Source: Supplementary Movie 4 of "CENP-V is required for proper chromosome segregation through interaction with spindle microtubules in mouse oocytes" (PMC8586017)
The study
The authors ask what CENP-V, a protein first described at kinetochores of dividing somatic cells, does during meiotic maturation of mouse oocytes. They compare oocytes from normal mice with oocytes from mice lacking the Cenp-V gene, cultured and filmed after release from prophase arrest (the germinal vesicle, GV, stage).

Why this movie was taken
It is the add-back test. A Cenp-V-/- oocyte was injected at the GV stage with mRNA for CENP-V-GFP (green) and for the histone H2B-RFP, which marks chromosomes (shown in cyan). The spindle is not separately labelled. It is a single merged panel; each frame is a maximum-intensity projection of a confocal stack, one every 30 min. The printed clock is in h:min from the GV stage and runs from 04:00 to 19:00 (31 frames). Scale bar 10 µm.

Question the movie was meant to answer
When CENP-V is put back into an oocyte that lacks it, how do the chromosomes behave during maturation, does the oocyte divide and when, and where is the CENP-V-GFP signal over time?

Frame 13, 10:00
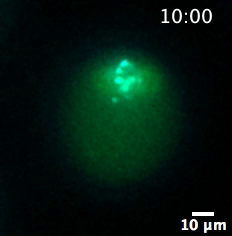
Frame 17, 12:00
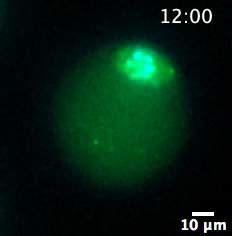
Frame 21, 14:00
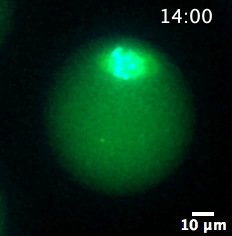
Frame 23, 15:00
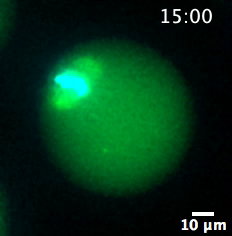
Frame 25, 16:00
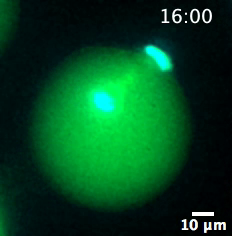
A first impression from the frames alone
Oocyte forms a metaphase-like plate at 10:30, loses it, and divides only after a second, tighter plate at 15:00. Frames: bivalents form a narrow band at 10:30, are ragged at 11:00, and are bent with a body far out at 11:30 while the spindle domain is still long. They stay dispersed to 13:30 and become compact at 15:00; two sets are seen at 15:30. Established: the checkpoint can hold APC/C in check while attachments are unstable. Inference: this looks like cohesive bivalents losing and regaining alignment, possibly because CENP-V is supplied late or in excess. If so, the add-back restores division but not a stable first alignment. Tilt explains part of 12:00-13:30 but not easily 11:30.

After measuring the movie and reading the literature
Chromosomes nearly line up, loosen, then divide late
In one mouse egg cell given back the missing protein CENP-V, the chromosomes drew almost into a line, spread out again over the next hour while the division spindle kept its apparent length, and separated about five hours later; most of the wider scatter in between can be explained by the spindle tilting.

What cannot be tested comes first. There is one add-back movie, one oocyte, frames 30 min apart and no z-stack, kinetochore or checkpoint marker. The cause proposed by the first reader is therefore untested, and repetition cannot be counted.

What is seen. The bivalents form a loose ball until 09:30, draw into a narrow band at 10:30, spread again, and part between 15:00 and 15:30. I asked how much of the spread is a plate seen at an angle. CENP-V-GFP outlines the spindle, so its projected length is a guide to tilt. Measured 40 ways per frame, the median length is 29.1, 29.1 and 30.5 um at 10:30, 11:00 and 11:30, while the chromosome set thickens along the axis from 7.2 to 9.5 to 11.0 um. With the stray bodies removed it is still 9.4 and 10.0. So in 1 of 1 oocytes, in two frames, alignment loosened without sign of tilt.

What went against the claim. From 12:00 the spindle looks shorter, and tilt of a flat plate explains 12:00 and most of 13:00, 13:30 and 14:30. My first length for 14:30 suggested in-plane scatter; the fuller test did not uphold it. The first plate is a single frame with bodies off it. The second is not tighter: 9.9 against 7.2 um, though tilt could hide a tight one.

Timing. Separate bivalents appear only at 05:00, so this oocyte began late and 10:30 is about 6 h after entry. Nulls are slow to enter (Fig. 2b). Some of the late division is a late start.

Other movies. None of 3 repeats it clearly. The control loosens slightly and tightens by 09:30. The null changes appearance with tilt and does not divide. Wild type with CENP-V-GFP looks looser as its spindle shortens, but the numbers are unreliable.

The paper. Text says add-back restores control values. Fig. 3b,c shows about 80% aligned by 8 h but only about half divided by 15 h. The example MI panel matches the 15:00 frame. Loss of alignment is not reported.

Reading, about 60%: slow congression with a brief near-plate, exaggerated by tilt. Checkpoint delay is a fair inference from reversine in nulls, not shown here. The nearest opened paper, PMC3220673, already describes asynchronous congression and routine attachment correction in mouse meiosis I. What remains new is one cell and one hour: a modest case.

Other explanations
1. One plate seen at changing tilt throughout (about 20%). FOR: explains 12:00 fully and most of 13:00, 13:30 and 14:30; the null spindle does turn end-on and back. AGAINST: 11:00 and 11:30 have unshortened spindles. It would need the spindle to elongate while tilting; a true length of about 28 um at 11:30 would suffice (hand calculation) against a measured range of 28.9-31.1, so it is not far out of reach.
2. Never aligned at 10:30 (about 15%; overlaps the best explanation). FOR: one frame, 11.4 um at 10:00, stray bodies. AGAINST: most chromosomes form a narrow band, and projection cannot narrow an in-plane axis.
3. CENP-V excess or late supply destabilises alignment (under 5% as shown). FOR: green rises. AGAINST: wild type + CENP-V-GFP stated to be like controls. Untested.
4. Early loss of cohesion (very unlikely). AGAINST: two compact sets at 15:30. Single chromatids not resolvable.
5. Saturation. Rejected for 10:30-11:30 (0-14 saturated blue pixels in frames 14-16; four thresholds); may inflate later frames.

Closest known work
Nearest opened: PMC3220673 (passages): in mouse meiosis I congression and spindle formation are out of step, many first attachments are wrong and routinely corrected, and a single bivalent can delay polar-body extrusion. Same kind of behaviour; no CENP-V, and no lost and regained plate in the passages read.
PMC8586017 (source, opened): early alignment and late division of add-back oocytes in Fig. 3b,c; no single-cell loss of alignment.
PMC3898714 (opened, passages): unstable univalents and chromatids move back and forth; checkpoint response to a few misaligned bivalents is weak. Differs: univalents or cleaved chromatids.
PMC12457643 (opened, passages): Kif11-haploinsufficient oocytes, misalignment and delayed anaphase; different cause.
PMC6680117: search abstract only, meiosis II.
Left as new: one add-back oocyte in which a near-plate loosened within an hour. 8 abstract searches found no such report; weak evidence of absence.

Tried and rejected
Spindle contours in checks snapped to chromosomes or spilled into cytoplasm; a check control and null values invalid (scale bar included), redone in 23 and 28. A check rescue lengths too short for several frames. A check lengths are single-setting values; a check replaces them where it was run (14:30 fell from 30.7 to 27.4 um, weakening my own reading). A check frame 20 is bimodal (22.5-30.2). Movie 1 chromosome measures contaminated by tubulin bleed-through. Rejected: 'second plate tighter'; 'scattered for four hours on an in-plane spindle' (my earlier wording).

